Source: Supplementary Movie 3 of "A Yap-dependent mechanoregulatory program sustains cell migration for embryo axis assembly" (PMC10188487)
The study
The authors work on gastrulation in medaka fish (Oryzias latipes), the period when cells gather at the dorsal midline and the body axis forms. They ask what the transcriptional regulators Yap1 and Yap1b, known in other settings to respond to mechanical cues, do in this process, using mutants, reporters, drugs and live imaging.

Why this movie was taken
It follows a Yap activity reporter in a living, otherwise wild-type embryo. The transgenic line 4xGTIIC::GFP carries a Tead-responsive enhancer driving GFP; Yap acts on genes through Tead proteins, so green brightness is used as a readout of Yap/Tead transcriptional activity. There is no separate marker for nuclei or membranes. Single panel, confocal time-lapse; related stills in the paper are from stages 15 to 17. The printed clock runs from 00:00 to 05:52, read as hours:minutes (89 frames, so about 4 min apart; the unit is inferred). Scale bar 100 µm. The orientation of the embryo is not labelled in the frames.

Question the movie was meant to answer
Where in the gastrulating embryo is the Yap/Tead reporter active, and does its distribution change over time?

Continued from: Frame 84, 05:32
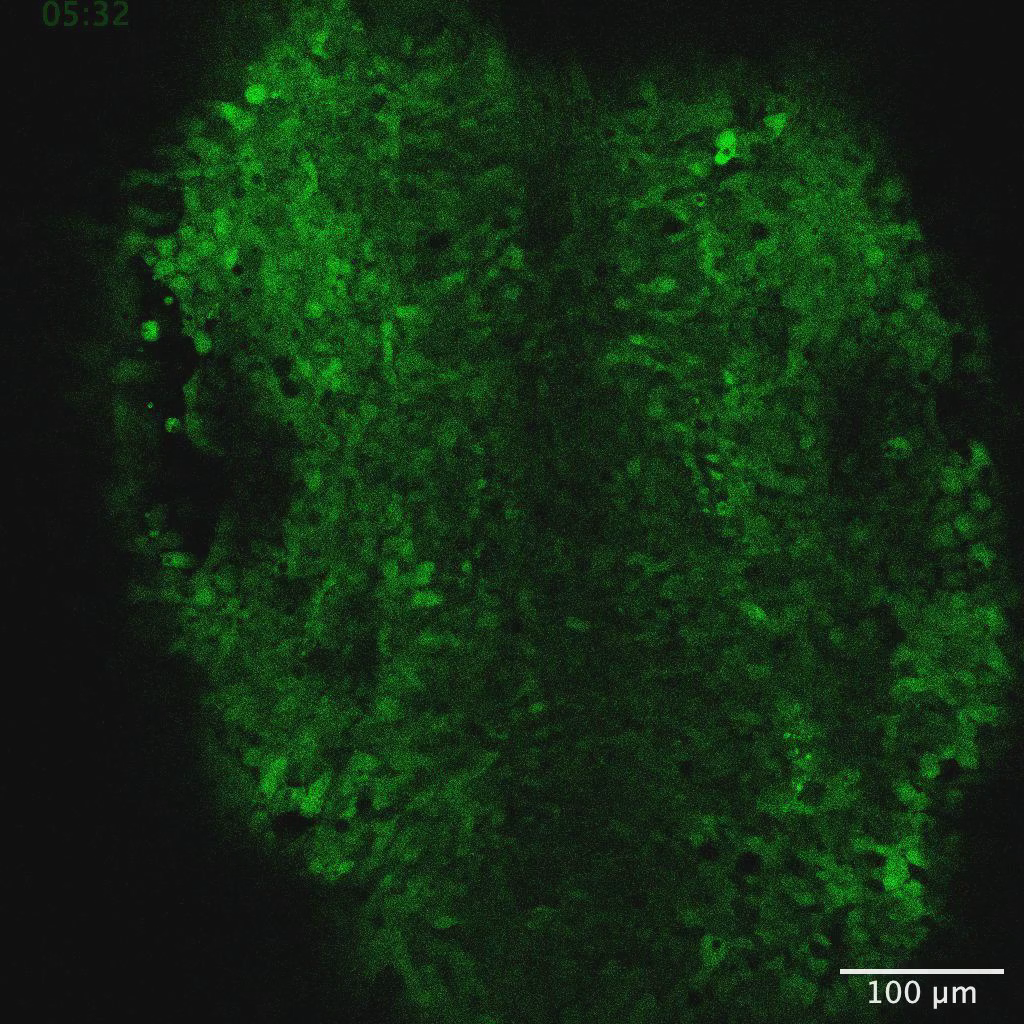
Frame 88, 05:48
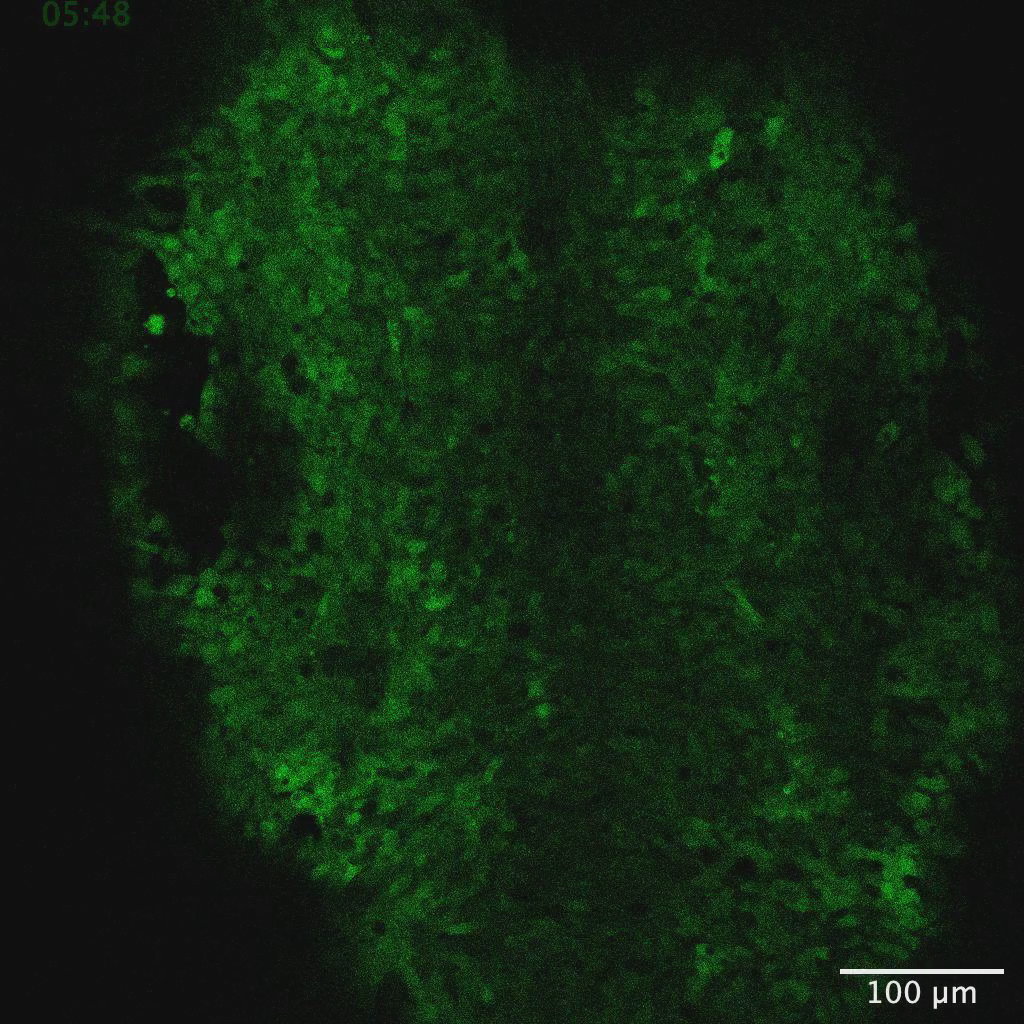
Convergence continues, and the first flank's cavity is carried along by its inner wall. In 16 minutes the inner rim and a small positive body beside it move about 8-9 µm toward the midline. Most of this appears after 05:40, but the whole embryo drifts a couple of micrometres one way and then back over these frames, so the apparent burst is mostly drift; net of it, each flank advances about 4 µm. A brighter body farther out moves only about 3 µm, and the slender cell nearer the axis about 3 µm. The body near the rim is probably still attached, while the outer one lags. Opposite, cells advance roughly 4-6 µm.

Reporter signal falls by about a seventh on the first flank by 05:44 and by almost a third across the opposite flank by 05:48, too fast for loss of GFP and with the cells still sharp, so this is not evidence of declining Yap/Tead activity. On the opposite flank, an oval cell is a slender profile about 30-35 µm long by 05:44, before that side dims; it may be elongating or cut at another depth.

Two small positive cells stand out beside the midline where one was bright, perhaps through focus or division. They do not form an activated domain: reporter activity remains strongest in flank tissue.

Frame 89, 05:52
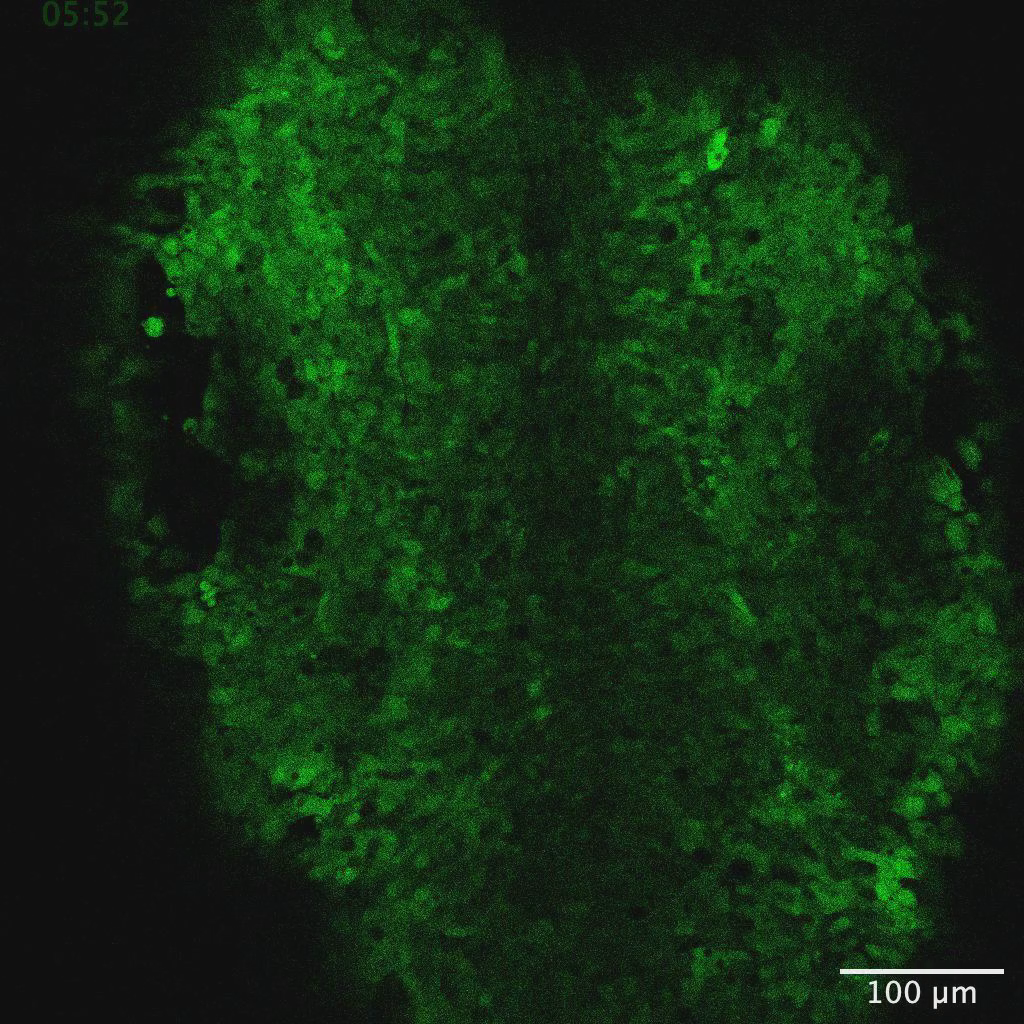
The flank cells almost certainly kept their GFP through the loss at 05:48. Signal returns on both sides within 4 minutes, too fast for new Tead-driven GFP to be made and mature, and the same dark profiles and puncta were present, only fainter, in the dim frame; light was probably lost briefly, rather than Yap/Tead activity. The slender cell on the opposite flank stays slender but looks shorter and thicker, so its change partly reflects where it is cut.

Strong cells on that flank lie about 2-3 µm closer to the midline, while the first flank shifts about 1 µm the same way, so part of this step is drift and only a little is convergence. Beside the first flank's cavity, a rounded positive cell now appears as several small bodies, perhaps blebbing or dying, though one frame cannot exclude a new section.

The movie ends with Yap/Tead reporter strongest in flank tissue and low at the midline. Positive cells have been carried inward, and flank tissue followed as it moved has also become about a third to a half brighter since 00:00, against about a fifth at the midline. Slow GFP accumulation within the flanks is therefore likely to contribute, although denser packing, thickening or better focus could also raise the signal.

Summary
In this medaka gastrula, flank cells converge on the dorsal midline while Tead-driven GFP marks their recent Yap/Tead transcription. At 00:00, reporter activity is mosaic and strongest in clusters on both flanks, with a broad, dim centre about 200-250 µm wide. By 00:44, positive cells on opposite flanks move toward each other, fastest in this first period (roughly 50 µm per hour on one flank), later at about 15-25 µm per hour. Flank cells travel faster than cells near the axis, so positive tissue compacts into broad bands. GFP-negative gaps move with their neighbours, which shows that tissue is carried bodily. By 03:52-05:32, convergence reaches cells beside the midline. From about 00:44 onward cells on the opposite flank also separate along the presumed axis, by roughly 4-7% per hour until 03:52 and more slowly afterwards; the first flank lengthens little, so tilt may contribute. From about 04:00, spaces open at one flank's margin, merge and join into a long cavity by 05:32, when the opposite margin opens too. At 05:52, the dim corridor is roughly 60 µm wide at one end and about 150 µm at the other. Regional signal drops (00:24, 02:16, 02:40, 04:04, 05:48) reverse within minutes, too fast for GFP turnover; cells stay in place and sharp, so light was probably lost rather than focus or Yap/Tead activity.

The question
The movie answers partly. The reporter is active mosaically in flank tissue and stays low along the presumed midline throughout (00:00, 02:12, 02:52, 04:40, 05:52). Its distribution does change: positive territory broadens and closes in from both sides, leaving a narrow dim corridor. Inward transport explains much of this, but not all. Flank tissue followed as it moves is already about 20-50% brighter by 02:12 and about a third to a half brighter by the end, while midline tissue gains about 10% and then 20%. One followed flank cell also brightens by more than half between 03:20 and 04:20. Rising transcription probably contributes; without a reference marker, induction, packing, thickening and focus cannot be separated. The dim midline is not an absence of cells: in the companion wild-type nuclear movie, the midline is the most densely populated region. But it does not prove Yap is inactive there, because GFP lags and midline cells may lie at another depth. Whether convergence needs Yap is not tested.

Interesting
1. Cavities open at both margins, with rounded positive bodies inside one, and the strip of cells between two cavities folds back onto the rim. They may be fluid spaces opened by tension or departing mesenchyme; in the companion wild-type nuclear movie, lateral regions also empty as cells converge. That spaces form and merge is fairly sure; the cause is not. Volumetric imaging with membrane and extracellular-fluid markers, plus local laser cuts, would test this, with unimaged embryos as damage controls.

2. The dim corridor ends narrower at one end than the other. Convergence may be more advanced at one axial level, perhaps anteriorly. Confidence is moderate, since curvature and orientation confound it. Nuclear tracking in light-sheet volumes with an axial marker would test it.

3. Neighbouring flank cells differ strongly in GFP, although they share a tissue environment. They may differ in tension, contact, lineage or layer, or in transgene expression. The mosaicism is clear, its meaning uncertain. A constitutive second reporter, a destabilized GFP and Yap immunostaining, compared with cell shape and migration speed, would distinguish these.

